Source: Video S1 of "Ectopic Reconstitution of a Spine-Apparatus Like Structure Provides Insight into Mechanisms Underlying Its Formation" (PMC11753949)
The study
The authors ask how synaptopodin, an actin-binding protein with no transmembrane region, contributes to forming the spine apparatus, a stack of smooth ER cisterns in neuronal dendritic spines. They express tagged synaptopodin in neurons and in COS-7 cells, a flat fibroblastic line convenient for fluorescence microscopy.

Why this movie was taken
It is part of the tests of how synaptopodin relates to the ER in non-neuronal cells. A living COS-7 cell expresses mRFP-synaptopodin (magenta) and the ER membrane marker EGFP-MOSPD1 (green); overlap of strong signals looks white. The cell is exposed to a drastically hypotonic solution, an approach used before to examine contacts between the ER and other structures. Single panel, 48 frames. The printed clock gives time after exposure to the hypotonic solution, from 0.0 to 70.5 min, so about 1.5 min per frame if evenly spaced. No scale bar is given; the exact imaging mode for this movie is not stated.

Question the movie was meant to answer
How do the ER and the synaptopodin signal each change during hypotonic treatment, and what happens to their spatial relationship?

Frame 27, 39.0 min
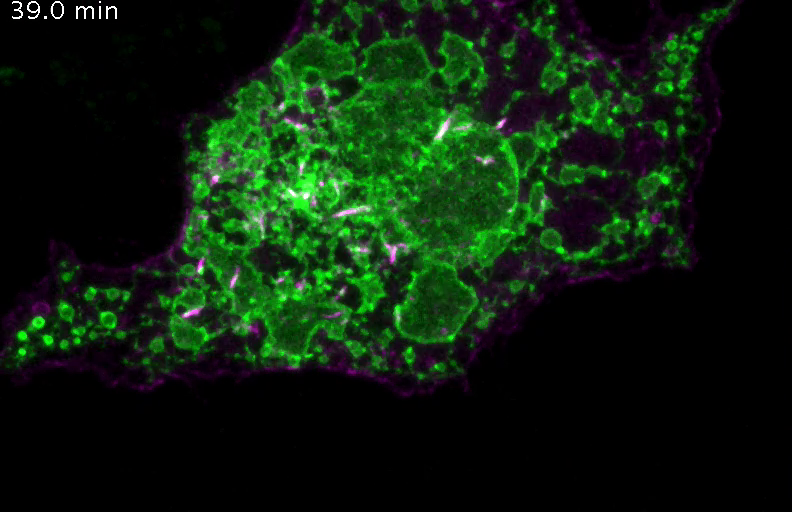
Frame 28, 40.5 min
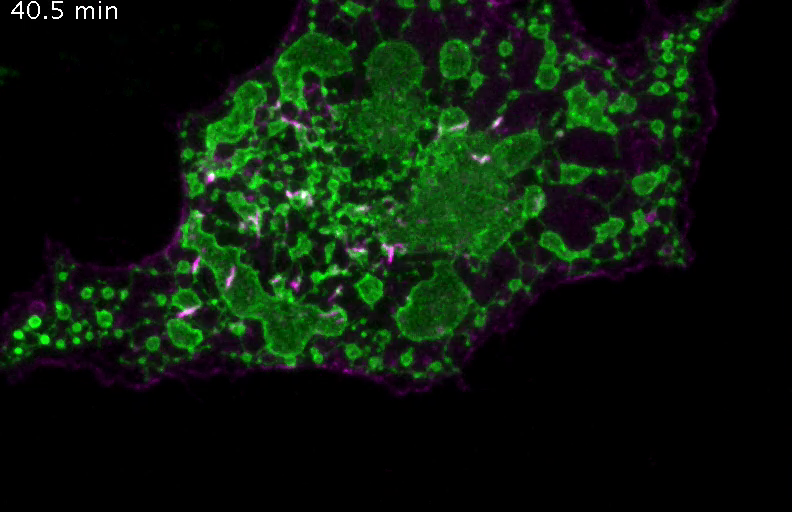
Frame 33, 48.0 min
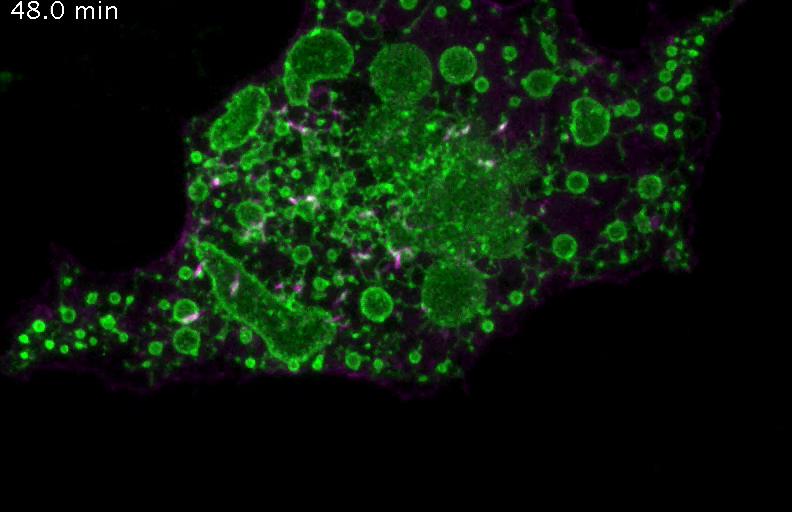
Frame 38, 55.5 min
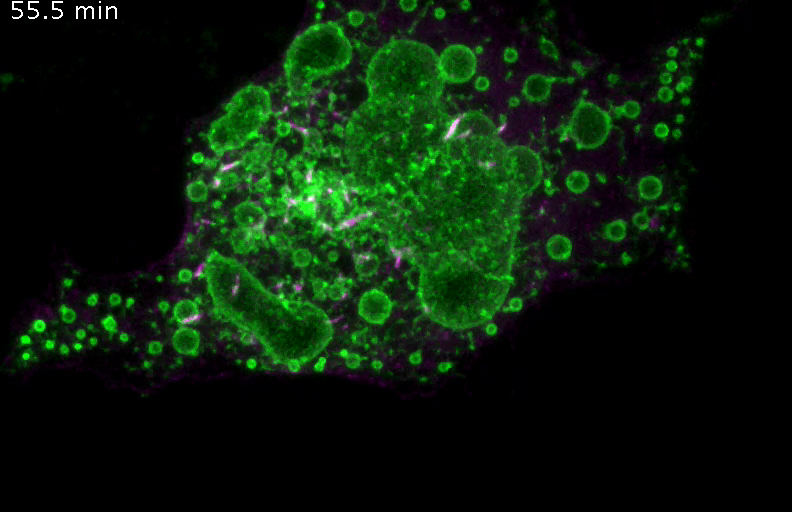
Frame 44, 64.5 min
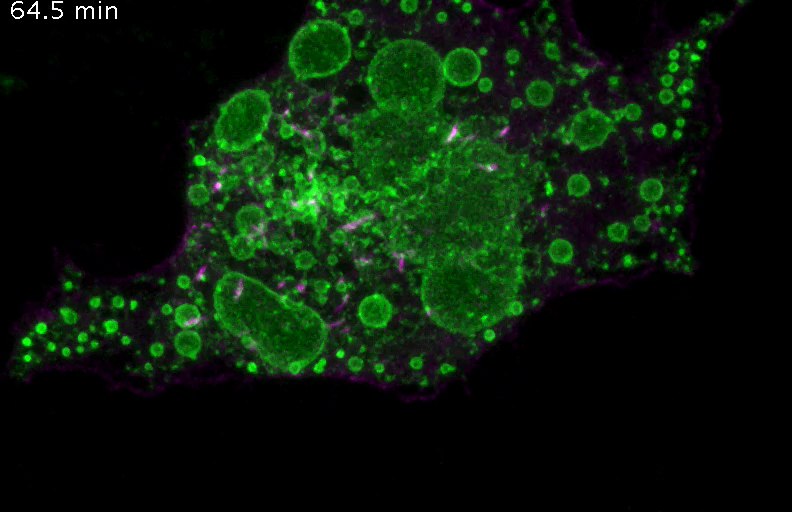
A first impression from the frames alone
One sac keeps one synaptopodin bar but seems to withdraw from another. As the long sac shortens in the second swelling, both bars stay nearly fixed. The extension-side end retracts toward its bar, but the bar remains inside the sac outline. At the other end a fainter bar overlaps the terminal lobe at 42-45 min, lies at the rim by about 54 min, and appears just outside it by 63-67.5 min. If both bars began at the same membrane, attachment strength differs between assemblies; otherwise the second was only overlapping in projection. The pair is an internal comparison that the notes do not use.

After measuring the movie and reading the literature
Swollen sac slides past fixed synaptopodin bars
As one swollen piece of a cell's internal membrane network rounds up, it slides past two faint synaptopodin bars that barely move, while at its other end the edge only just reaches a brighter bar as the movie ends, so this single sac does not show whether one bar is held more firmly than the other.

One sac in one cell is all that can be counted here. It swells, partly recovers and swells again during hypotonic treatment, with bar A over its extension-side end and bar B, with a small neighbour B2, over the opposite lobe.

Two tests the attachment claim needs could not be run. There is no z-stack, so contact in depth is unknown. And the movie stops before the sac edge passes A.

What the reader saw is there. The sac shortens from 193 to 130 px, while the bars stay within about 5 px relative to other bars. The far edge travels along nearly all of B, whose centre goes from 10 px inside to 11 px outside between frames 29 and 48; its inner tip still meets the rim until about frame 47. B2 is uncovered too. At the near end the rim also closes in, from 30 to 13 px from A's centre, reaching A's tip only in the last frame. A was not 'kept' under the same trial that B failed. Rays beside B show the rim pausing at the same place, so B does not visibly hold it back, apart from a brief point at frame 46.

The ER signal gives a hint of a difference, no more. A exceeds its surroundings in all six periods (1.25-1.42). B is below its surroundings in frames 7-25 (0.76-0.80), rises to 1.44 as the rim crosses and ends at 0.85. My earlier value of 1.00 for B came from a mask that had slipped off the bar and is withdrawn. Against the hint, copies of A's mask placed nearby often score almost as high: A passes the 95th percentile in only 2 of 6 periods. Red-bright parts of A and E with little green argue against channel bleed. Refocusing does not place A and B at different depths.

Bar E, at the sac's side, was left behind as well and seems to keep a green patch (1.42 at the end; just above its control 95th percentile in that bin only).

The simplest account is a rounding sac sliding past bars held by something untested. The paper already reports the end point: 90% of elements in contact with ER at 60 min, with 0, 1 and more contacts plotted in Figure 2E. Giant ER vesicles keeping organelle contacts in swollen COS-7 cells are known. Only the time course at this sac is left as new, and it does not show different grip.

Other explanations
1. Different attachment strength: A firmly bound, B weakly bound and detached (about 15%). For: A keeps ER signal, B's inner tip stays at the rim for several frames, a brief pointed tip at frame 46 (35 px against 30-31 on neighbouring rays), B rises to 1.44 at frames 28-31. Against: A was never challenged; B had no ER excess before withdrawal; no sustained pinning.
2. Strict projection: B never touched this sac (part of the 75%, perhaps half of it). For: B below its ring in frames 7-25; bars do not follow the membrane. Against: end contact at 39-47 and the 1.44 rise; one plane cannot settle it.
3. Drift, focus or splice artefact (under 3%): the shift is relative to bars in the same frames and takes about 20 frames.
4. B moves with the rim: rejected; B shifts at most about 4 px while the rim moves about 20 px along it.
5. Spectral bleed explains A's green: unlikely, from the within-bar thirds; not excluded for faint bars.

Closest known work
PMC11753949 (source, passages and Figure 2 opened): nearest. Same cell and assay; already counts elements with and without ER contact after swelling. New here is only the time course at one sac. PMC11042382 (preprint, passages opened): same wording. PMC11069511 (passages opened): hypotonic COS-7 cells form giant ER vesicles that keep contacts with other organelles; no synaptopodin or bars. PMC9586327 and PMC6737913: abstracts in search results only; neuronal synaptopodin, no swelling described.

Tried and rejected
Corrected: the earlier B and B2 ratios for frames 7-25 (1.00 and 1.26) came from masks that had lost the bar; a check showed almost no red excess under B's mask there. Registration of the bar group restored it (red excess 60-71) and gave 0.76-0.80 for B and 1.03-1.05 for B2.
Against or inconclusive: displaced-mask controls leave most A bins, and all E bins but the last, inside the 95th percentile. Depth test by refocus at frame 39: red falls to 0.49 (A), 0.71 (B), 0.53 (B2), 0.58 (C); D and E about 1.0 but by peak, a different and clipped measure; it does not separate A from B. ER-overlap survey: B (0.97 to 0.15) and B2 (0.92 to 0.02) are 2 of 28 tracked bars losing more than half, but with a fixed threshold, and B's flanks fall equally, so this shows uncovering rather than detachment. Automatic edge finding along B was noisy; global segmentation merges vesicles in several frames; a first registration returned nothing.

